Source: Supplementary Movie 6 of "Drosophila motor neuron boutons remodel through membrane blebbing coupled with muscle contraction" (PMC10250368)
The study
The authors film neuromuscular junctions, where motor neurons contact muscle, in live, partly dissected third-instar Drosophila larvae. They ask how wired motor neurons add new boutons (the round swellings of the nerve terminal that hold synapses) when activity rises, and what the cytoskeleton does meanwhile.

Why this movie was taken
It is part of the set following membrane and F-actin together. The larva was stimulated with high-potassium saline, which depolarises neurons, before filming. It was not anaesthetised, so muscle contractions can move the tissue. Both panels show the same field in grey: left, "Membrane" (CD8-GFP, neuronal membrane); right, "F-actin" (Lifeact-Ruby). Both markers are expressed only in neurons (NSyb-Gal4), so muscle is not labelled. Spinning-disk confocal, shown as projections of z-stacks. The printed clock runs from 00:00 to 42:30, read as min:s, about 6 s per frame over 426 frames. An arrow may mark the site of interest. No scale bar is visible in the frames checked.

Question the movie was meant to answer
Does the shape of the nerve terminal change after stimulation, where and how fast, and how is F-actin distributed at any site that changes?

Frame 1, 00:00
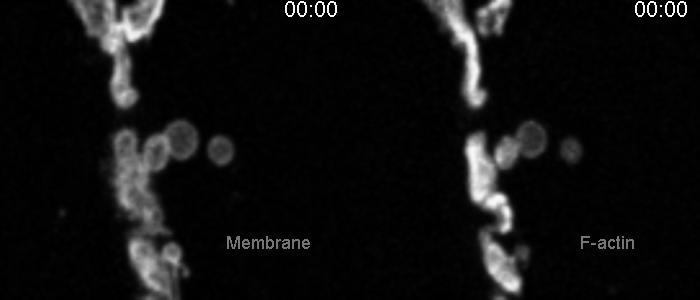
This is a motor neuron terminal on a larval body-wall muscle. The axon ends in a chain of boutons, which release glutamate onto the unlabelled muscle that fills the dark space around them. Depolarisation opens calcium channels and triggers vesicle release. In other work on this junction, strong activity also makes the wired terminal add boutons within minutes to hours, often before they have synaptic machinery or a postsynaptic partner. High potassium has already been applied, so the film asks where this neuron changes shape next and whether actin filaments gather there or stay sparse.

The terminal already has two kinds of compartment. The main branch is irregular and rich in Lifeact signal, and its visible breaks are probably necks too thin or too dim to detect. Beside it sit three smooth, rounded boutons, with a smaller one further along the branch. Their F-actin is much weaker than the branch's, and the largest has only a faint rim around a dim interior, suggesting a thin actin cortex. The outermost has no visible link to its neighbours. Their roundness and sparse actin fit recently added, pressure-inflated boutons, but that is a guess: one frame cannot date them, and their membrane signal is also somewhat weaker.

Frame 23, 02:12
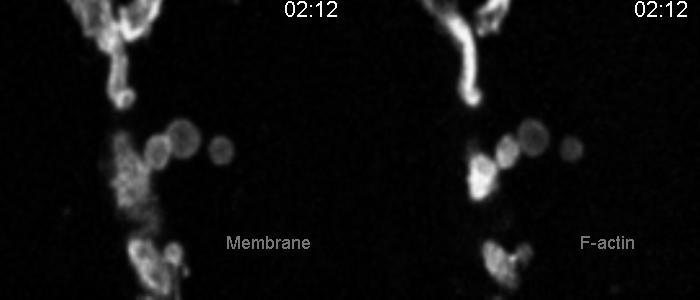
The main branch loses Lifeact signal from parts of its length, while the rounded boutons neither grow nor multiply. In the central segment, the thin, curved tail fades first, starting at its far end by about 00:24, and is almost gone by 01:48. The segment's upper end then dims too, leaving F-actin concentrated in the middle, beside the bouton chain. The bright stretch above persists, so general bleaching is unlikely.

The membrane is still there along both dimmed parts, though fainter and less sharply outlined, so the branch has not retracted. Local filament disassembly or actin drawn toward the middle could explain this within two minutes. But because the membrane blurs as well, those parts may simply be tilting out of the imaged depth, perhaps as the muscle shifts, so I would not yet call this actin remodelling.

The three boutons keep their size, position and sparse actin. If pressure inflated them, that growth has paused or finished.

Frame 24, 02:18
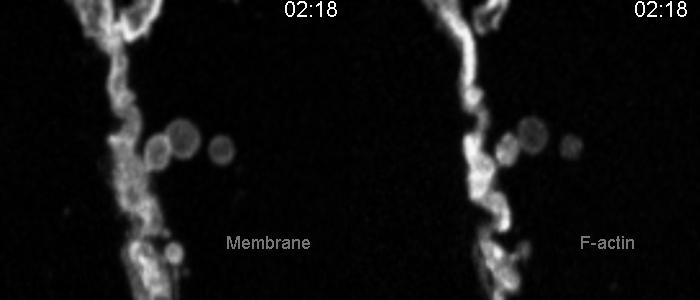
The terminal's main branch turns out to be one nearly continuous process that kept its F-actin throughout. Within a single 6 s step, the faded upper end and curved tail of the central segment return in both membrane and Lifeact, along with a thin neck joining that segment to the stretch above. Regrowing this much membrane and actin at once, in the same places, is implausible. The branch has most likely come back into the imaged depth, through refocusing or muscle movement, so the earlier fading was not filament disassembly, and the gap above was not simply a neck too thin or dim to detect.

The three rounded boutons keep their size and position and remain poor in F-actin beside the recovered branch. The small bouton further along also stays weak in Lifeact despite a clear membrane outline. That contrast therefore survives the depth change, but no bouton has been added, so how these formed remains unknown.

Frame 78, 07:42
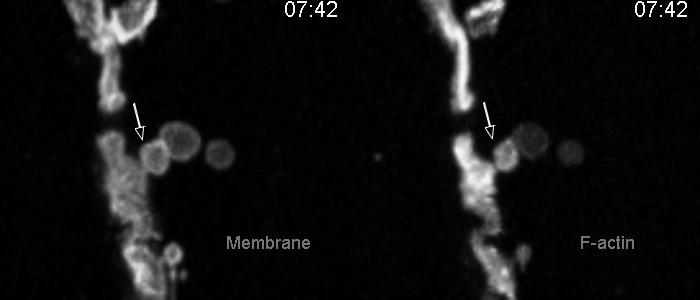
The bouton nearest the branch starts to push outward on one side. Its elongated oval broadens across its short axis by roughly 15% between 05:00 and 07:42, most clearly after about 06:30. The free rim on the far side stays smooth while the branch-facing shoulder moves out and becomes slightly angular. Its interior clears from about 05:54, leaving Lifeact mainly in a rim that matches the membrane outline. Slow filling with cytoplasm, which stretches the actin into a cortical shell and yields first on one side, would fit, although a shift in focus could also sharpen the rim. The largest bouton widens slightly too, with sparse, fading Lifeact, while its membrane remains clear. That argues against actin building up to drive any swelling there, although bleaching could contribute to the fading.

The arrow now marks that branch-facing shoulder. No separate bud is visible there yet, and the bouton count is unchanged, but the shoulder may be the first sign of one.

The neck in the main branch fades from both markers after 05:00 and is gone by 07:42. Since it vanished and returned before, it is probably leaving the imaged depth again rather than severing.

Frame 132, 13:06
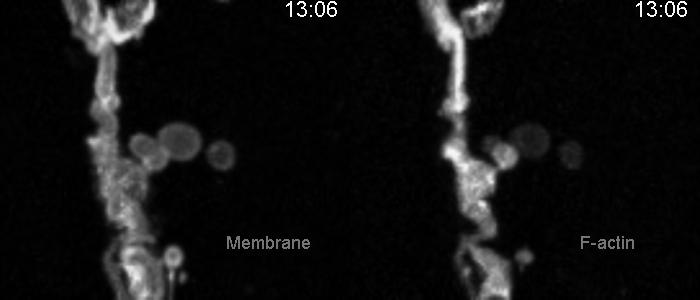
The terminal adds a bouton, and it does so by budding from an existing one. The branch-facing shoulder of the bouton nearest the branch keeps moving outward without a pause and is an obvious bulge by 08:30. It is a small sphere by about 09:54, and it reaches nearly its full width by about 11:06. The bud and parent then keep lengthening as a pair until about 13:00, when the bud is about as large as its parent. This is minutes-scale growth, fastest at first, without a long thin protrusion coming first.

F-actin does not concentrate at the site: Lifeact in the bud stays at about a third of the parent's, while its membrane outline is clear. That fits bleb-like inflation, in which pressure pushes cytoplasm through a weak spot in the actin cortex; blebs in other cells also look free of F-actin while they grow (PMC3989058). The parent also looks smaller and loses its hollow rim, so it probably supplies some of the volume and membrane, though overlap makes this uncertain.

The branch's neck returns at 08:36 in membrane and 08:42 in Lifeact, confirming it was never severed. The shoulder was already bulging before that depth shift and grows smoothly across it, so the shift did not create the bud.

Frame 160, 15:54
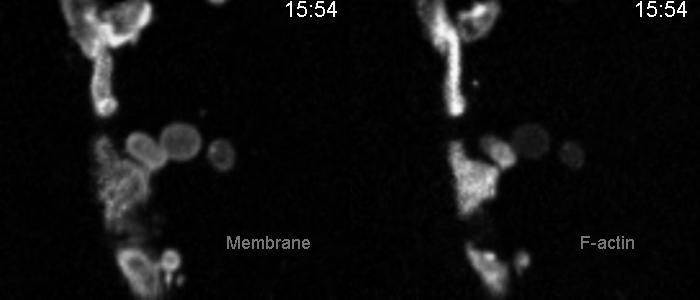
The new bud and its parent are becoming one continuous compartment. The membrane boundary between them at 13:06 weakens from about 14:00, and by 15:00-15:24 they share a smooth, capsule-like outline with only a slight waist. The opening between them has probably widened, although two overlapping spheres sliding or rotating side by side could also hide the boundary.

Lifeact in the bud strengthens slightly over the same three minutes, from about a third to about two fifths of the parent's, and its parent-facing end stays brighter. This suggests that actin or unbound probe is entering from the parent after the bulge formed. Lifeact alone cannot separate that from new filament assembly on the bud membrane. Either way, F-actin arrives late, which fits pressure-driven inflation better than actin pushing the bud out. Growth has slowed: the bud is at most slightly larger, and the other boutons keep their size while their weak Lifeact fades further, more than their membrane does.

The branch's neck and lower stretch vanish again after 15:24 in both markers, most likely another depth shift. The joining began before that, so the shift did not create it.

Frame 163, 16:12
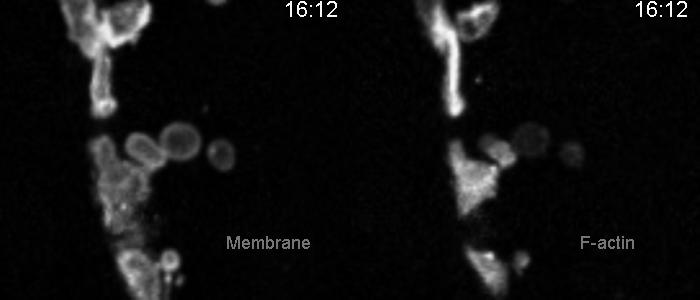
The terminal does not remodel in these 18 seconds; the preparation most likely moves, probably through a brief muscle contraction. The main branch loses much of its membrane signal at 16:00 while its Lifeact holds, then loses much of its Lifeact at 16:06 while its membrane holds, and both are back by 16:12. Real filament loss and regrowth in the same shape within 12 s is implausible. More likely the two markers are imaged one after the other and each scan caught a different movement. The rounded boutons stay visible throughout, so they probably sit at a different depth from the branch.

The bud and its parent keep their shared, capsule-like outline, but the bud's Lifeact is still clearly weaker, with a step near the waist. Free probe should even out within seconds through a wide opening, so much of the parent's Lifeact is probably filament-bound, or the opening is narrower than I suggested.

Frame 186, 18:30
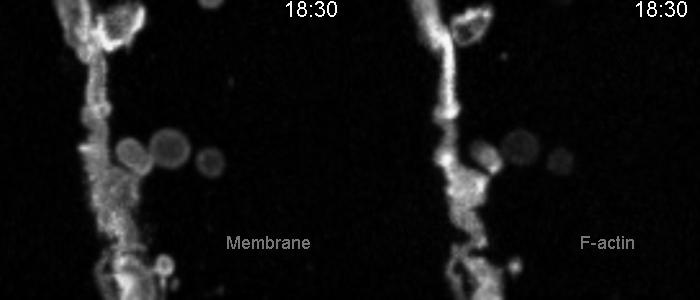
The terminal adds no bouton in these two minutes; the new bud and its parent settle into a single compact oval. Their shared membrane outline shortens slightly and the waist shifts toward the parent's far end, so more of the compartment now belongs to the rounded bud side. Pressure evening out between two connected chambers could do this, but a slight rotation could too.

F-actin still favours the parent. The sharp Lifeact step near the waist softens at 17:00, returns by 17:24-17:42, then softens again into a gradient that is brightest at the parent's far edge. Because it fluctuates, I would not call it actin steadily spreading into the bud. The outermost bouton rounds up slightly, with no Lifeact gain.

The main branch comes back into the imaged depth in stages, in Lifeact especially: its lower stretch by 16:36, then the neck by 18:06, with a hollow loop emerging lower down. Both markers return along the old path, which argues against regrowth.

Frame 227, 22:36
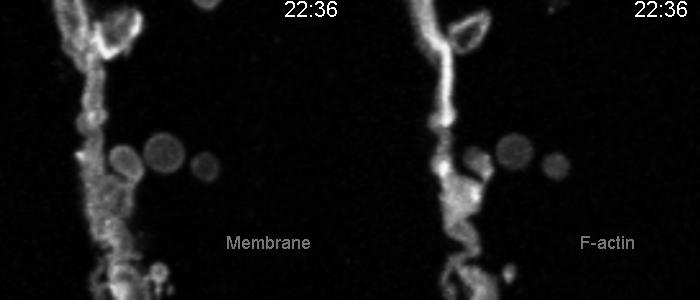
The budded pair begins to part from the largest bouton, and the older boutons recover Lifeact signal, while the terminal adds no new bouton. From about 19:00 the membrane contact between the parent's far end and the largest bouton darkens steadily, and by 22:36 a thin gap is opening. The parent's end draws in and tapers over the same minutes, so it probably pulls back from its neighbour, although a slight rotation could also part them.

The outermost bouton, barely visible in Lifeact at 18:30, about doubles in brightness from around 19:00, and by 22:36 it is brighter than its larger neighbour, which gains somewhat less. Their sizes hold and their membrane signal does not rise, so a simple gain in overall brightness cannot explain this. The rise is diffuse, with no rim or patch. It brings both back close to the Lifeact they had at 00:00, before they faded. Probe or actin returning to the cytoplasm would fit, but so would a slow depth shift affecting the two markers differently, so I would not call it new actin.

The bud and its parent keep a blunt, tapered outline. Lifeact still favours the parent's far end, so this imbalance has lasted minutes, supporting filaments held there or restricted exchange. The branch keeps its F-actin.

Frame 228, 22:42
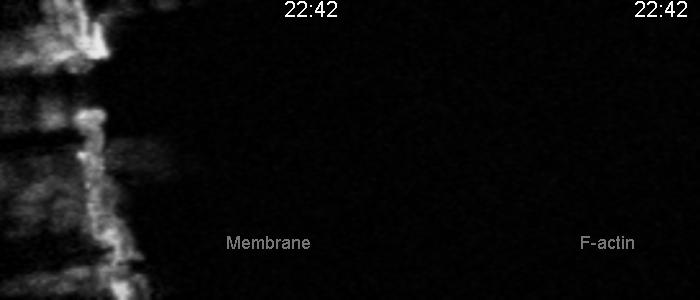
The muscle under the terminal has probably contracted hard and dragged the whole neuron sideways. Within one 6 s step Lifeact vanishes from the entire field, and the membrane breaks into horizontal bands and blurred copies displaced to the side away from the boutons. No cell could dismantle all its F-actin that fast while keeping its membrane, so this is movement, not actin loss. Part of the main branch still lies on its old path beside the displaced copies, as expected if the tissue moved partway through the membrane stack and had left the view before Lifeact was scanned. That supports the earlier idea that the markers are imaged one after the other. A stage shift by the operator would look similar.

The rounded boutons leave only a faint smear, so their fate cannot be judged here. A contraction could briefly squeeze the terminal and raise its internal pressure, which might favour bleb-like budding, but that is a guess to test once the terminal returns.

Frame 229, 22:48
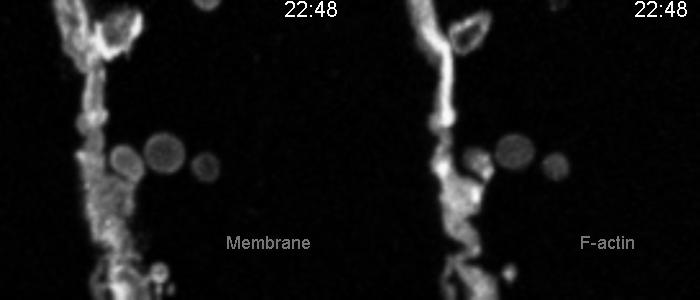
The terminal comes back whole within 6 s: the main branch regains its old path and its F-actin, and all the rounded boutons return to their earlier places. That confirms that the tissue moved and that no actin was lost. A muscle twitch that relaxes explains such an exact return well, though a stage shift that was then reversed is still possible. The outermost bouton also returns to its place despite having no visible link, so it is probably anchored to the terminal or the muscle surface and not drifting free.

No bud has appeared, so if this was a contraction, any pressure pulse had no immediate visible effect. A delayed effect remains possible.

F-actin in the budded pair still favours the parent's far end, where Lifeact forms bright clumps, while the bud stays dim. That unevenness survived the jolt, which supports filaments held in the parent. The larger and outermost boutons keep diffuse, weak Lifeact without a strong cortical rim.

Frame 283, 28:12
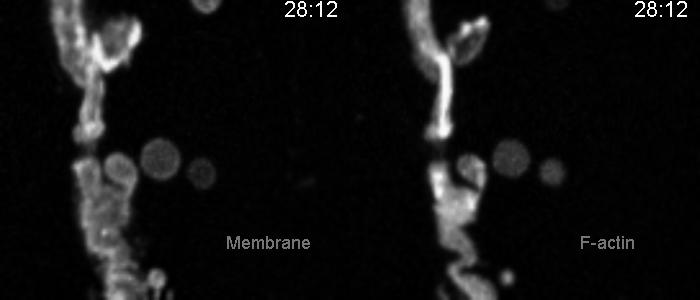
The bud gains F-actin long after it took its shape, while the terminal adds no new bouton. Lifeact in the bud is steady until about 25:30, then rises by about 40%, and by 28:12 the bud has a visible rim on its branch-facing side. Over the same minutes, the bright clumps in the parent give way to a narrow band along the side away from the branch. The pair's membrane outline changes little, ending as a rounded bud with a tapered tail, so this is not another round of inflation. Filaments may be assembling a cortex in the bud, as blebs in other cells do over time (PMC3989058), but actin entering from the parent or a slight rotation of the pair could also explain it.

The gap between the budded pair and the largest bouton clears further, with little membrane signal left to bridge them by 28:12. The larger and outermost boutons largely keep their size, and their Lifeact no longer rises; the outermost even dims slightly. That weakens my earlier suggestion of actin returning there.

The branch's neck fades slowly in both markers as the tissue drifts, probably leaving the imaged depth again.

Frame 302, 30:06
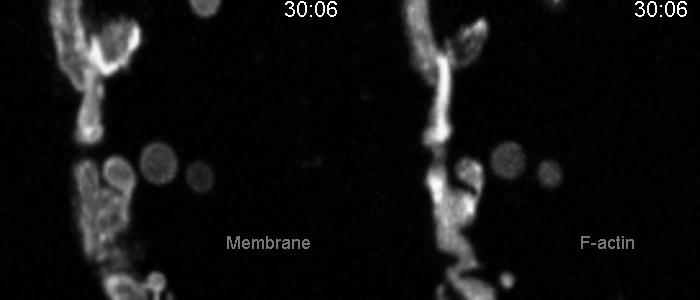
The terminal adds no bouton in these two minutes, and the budded pair keeps its rounded head and tapered tail, so its growth remains stopped. F-actin inside the pair rearranges instead: by 29:12 the narrow band along the side away from the branch has broken into patches on that side and in the tail, while the bud keeps a weak rim. Filaments therefore probably turn over within a stable shape, although a slight rotation could shift the patches. Lifeact in the bud continues to creep up, by roughly a tenth, with its membrane signal unchanged.

The largest bouton starts to shrink, by about 3% in diameter and mostly across the side-to-side direction, with no Lifeact building up around it, while the outermost bouton keeps its size. Slow fluid loss or a pressure drop would fit better than actin-driven contraction, but a small tilt or depth change could look the same. The gap between it and the budded pair is now dark.

The branch's neck reappears faintly in Lifeact at 30:06 but not in membrane. With the markers probably scanned at different moments, renewed depth movement explains this better than new actin.

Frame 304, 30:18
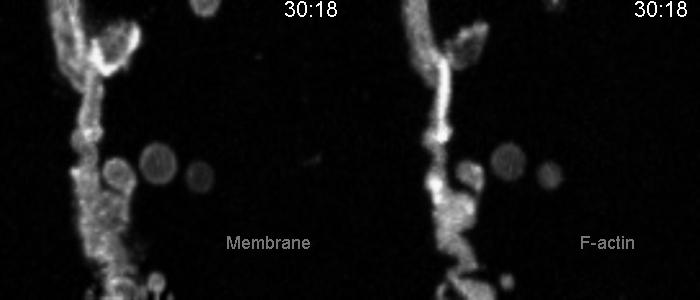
The terminal does not remodel in these 12 s; the tissue most likely shifts in depth and returns. At 30:12 the main branch loses its neck and much of its lower stretch in both markers, and its uppermost part dims as well. By 30:18 all of this is back along the old path, and the neck now shows in membrane as well as Lifeact, so the gap at 30:06 was not a break. A muscle twitch or a focus change could cause this.

The rounded boutons keep their size and position and stay visible while the branch fades, which again places them at a different depth. With much of the branch out of view, the budded pair's tail still runs down to the part of the branch beside it, so it may be a stalk joining the two, though overlap could mimic this.

Lifeact in the bud briefly looks more even at 30:12, then patchy again, so some of the rearrangement I attributed to filament turnover may reflect depth.

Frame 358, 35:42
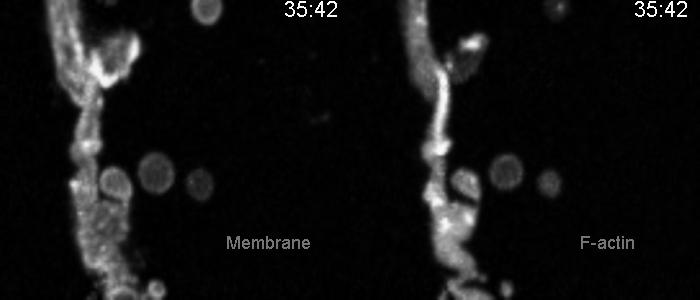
The terminal adds no bouton in these five minutes and rearranges F-actin within shapes that hardly change. The clearest case is the rounded lobe attached beside the upper branch. Its Lifeact starts along the outer edge, breaks into small spots by 33:54, and then gathers into one compact patch at the tip away from the branch, while the rest dims. Its strong membrane outline does not follow and nothing bulges there, so local F-actin enrichment need not produce a bud. Filament turnover probably drives this, though a slight tilt could contribute.

The budded pair keeps its rounded head and tapered tail. Its Lifeact becomes more even, with a fuller rim by 35:42, which fits late cortex assembly. The largest bouton also shows a thin Lifeact rim, but this comes and goes. It narrows by about another 3% by 32:30 and then holds, while the outermost bouton barely changes, so the shrinkage is slow and local to that bouton.

The branch slides along its own axis slightly farther than the neighbouring boutons, suggesting that they sit at a different depth or are anchored partly independently. The branch's neck stays visible.

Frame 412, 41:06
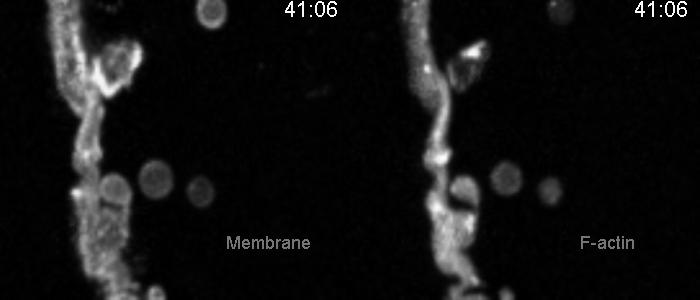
The terminal adds no bouton in these five and a half minutes, and most of its shapes are nearly stable even though F-actin within them keeps changing. The patch at the tip of the lobe beside the upper branch shifts between one and two lumps but stays put, with a faint rim around the rest of the lobe. Filaments probably turn over within a lasting assembly site. The lobe's outline does not bulge there, which again shows that concentrated F-actin need not make a bud.

In the branch, the bright F-actin strand running down to the swelling above the boutons dims, mostly after 39:18, while its membrane stays clear. The tip patch stays bright, so bleaching alone does not explain this. Some filaments may be disassembling, but the tissue is drifting and depth could contribute.

The budded pair remains a round head on a tapered tail, which curves down to meet the branch, strengthening the case for a stalk. Lifeact in the bud rises by about a fifth or more, and from about 39:00 the head is at least as bright as the tail, so F-actin no longer favours the parent side. The largest bouton shrinks again, by about 5% in diameter in both markers, while the outermost bouton keeps nearly the same size. Slow loss of fluid is a likely cause, though a depth change is not excluded.

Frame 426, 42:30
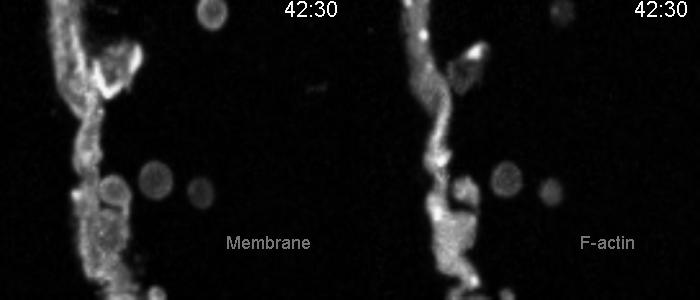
The terminal ends the film with no further bouton: in these last 84 s its membrane outlines hold while small F-actin concentrations come and go. In the lower branch, the bright Lifeact patch where the budded pair's tail meets it fades by 41:36, leaving that swelling more even. In the upper branch, one bright spot fades where it stands while another, farther up, brightens by about 41:54 and persists to the end. The two are visible together at 41:54, so two separate clusters are turning over, not one cluster moving. The lobe's tip patch settles from two lumps into one without any bulge. Lifeact in the bud turns from fairly even to patchy, but the pattern flickers, so I would not call it a lasting change.

Across the movie, the one clear addition was the bud that inflated within minutes without concentrated F-actin, then gained actin later. That fits pressure-driven, bleb-like growth, although the film measures neither pressure nor contraction force. Nor can it date the other rounded boutons, which remain poor in F-actin.

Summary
After depolarisation, a wired motor neuron can add boutons to its existing terminal. Here an F-actin-rich main branch lies beside three rounded boutons with little F-actin, already present at 00:00. The bouton nearest the branch pushes out its branch-facing shoulder from about 06:30, bulges plainly by 08:30, and carries a small spherical bud by about 09:54. The bud nears full width by 11:06, and the pair stops lengthening at about 13:00. Lifeact in the bud stays at about a third of the parent's throughout. From about 14:00 the boundary between bud and parent disappears, and they become one compartment, a rounded head on a tapered tail that persists to 42:30. Lifeact rises in the bud later, most clearly after 25:30, and by about 39:00 the head is at least as bright as the tail.

So the bud's lasting result may be a relocated or reshaped bouton: the count of round compartments here ends as it began. Cytoplasm pushed through a weak cortex would explain this sequence. Abrupt fading and displacement of the branch, including at 22:42, reversed within seconds to minutes and most likely reflect tissue or focus movement, not actin loss.

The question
The movie answers partly. The terminal does change shape: a bud swells smoothly from an existing bouton, mostly between 06:30 and 11:06, then merges with its parent by about 15:24. F-actin is sparse in the bud while it grows and much stronger in the parent and branch; compare both markers at 13:06. It is still uneven at 22:36, rises through 28:12 and 30:06, and is nearly even at 35:42 and 41:06. Expansion without F-actin followed by cortex assembly is the order described for blebs in other cells (PMC3989058). This supports bleb-like inflation over actin-driven protrusion, but pressure and contraction force were not measured. One event and repeated depth shifts limit the conclusion. Nor does it show that stimulation caused the bud: Supplementary Movie 9, filmed at rest, also shows a bouton extending a Lifeact-poor bulge. The film cannot show whether the bud became a functional synapse.

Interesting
The nearest bouton touches the largest at 00:00 and 13:06, but their contact fades from about 19:00 and a dark gap separates them by 30:06. The parent's end tapers over the first minutes of this, so the pair may have pulled away along an unseen neurite, or a connection may have broken. I am fairly sure of the gap, unsure of its cause. Brighter membrane imaging, or photobleaching one bouton to test cytoplasmic exchange, would tell.

The largest bouton loses about a tenth of its diameter between 28:12 and 42:30, in both markers, while the outermost changes little. It may be losing fluid, or sinking in depth. I am fairly sure of the narrowing, not its cause. Full z-stacks, to measure volume, would separate these.

In the lobe beside the upper branch, F-actin gathers into a tip patch by 35:42 that lasts to 42:30 without a bulge. It may be an assembly or endocytic site. I am fairly sure of the patch, not its role. Imaging Arp2/3 or clathrin, and blocking actin assembly, would test this.

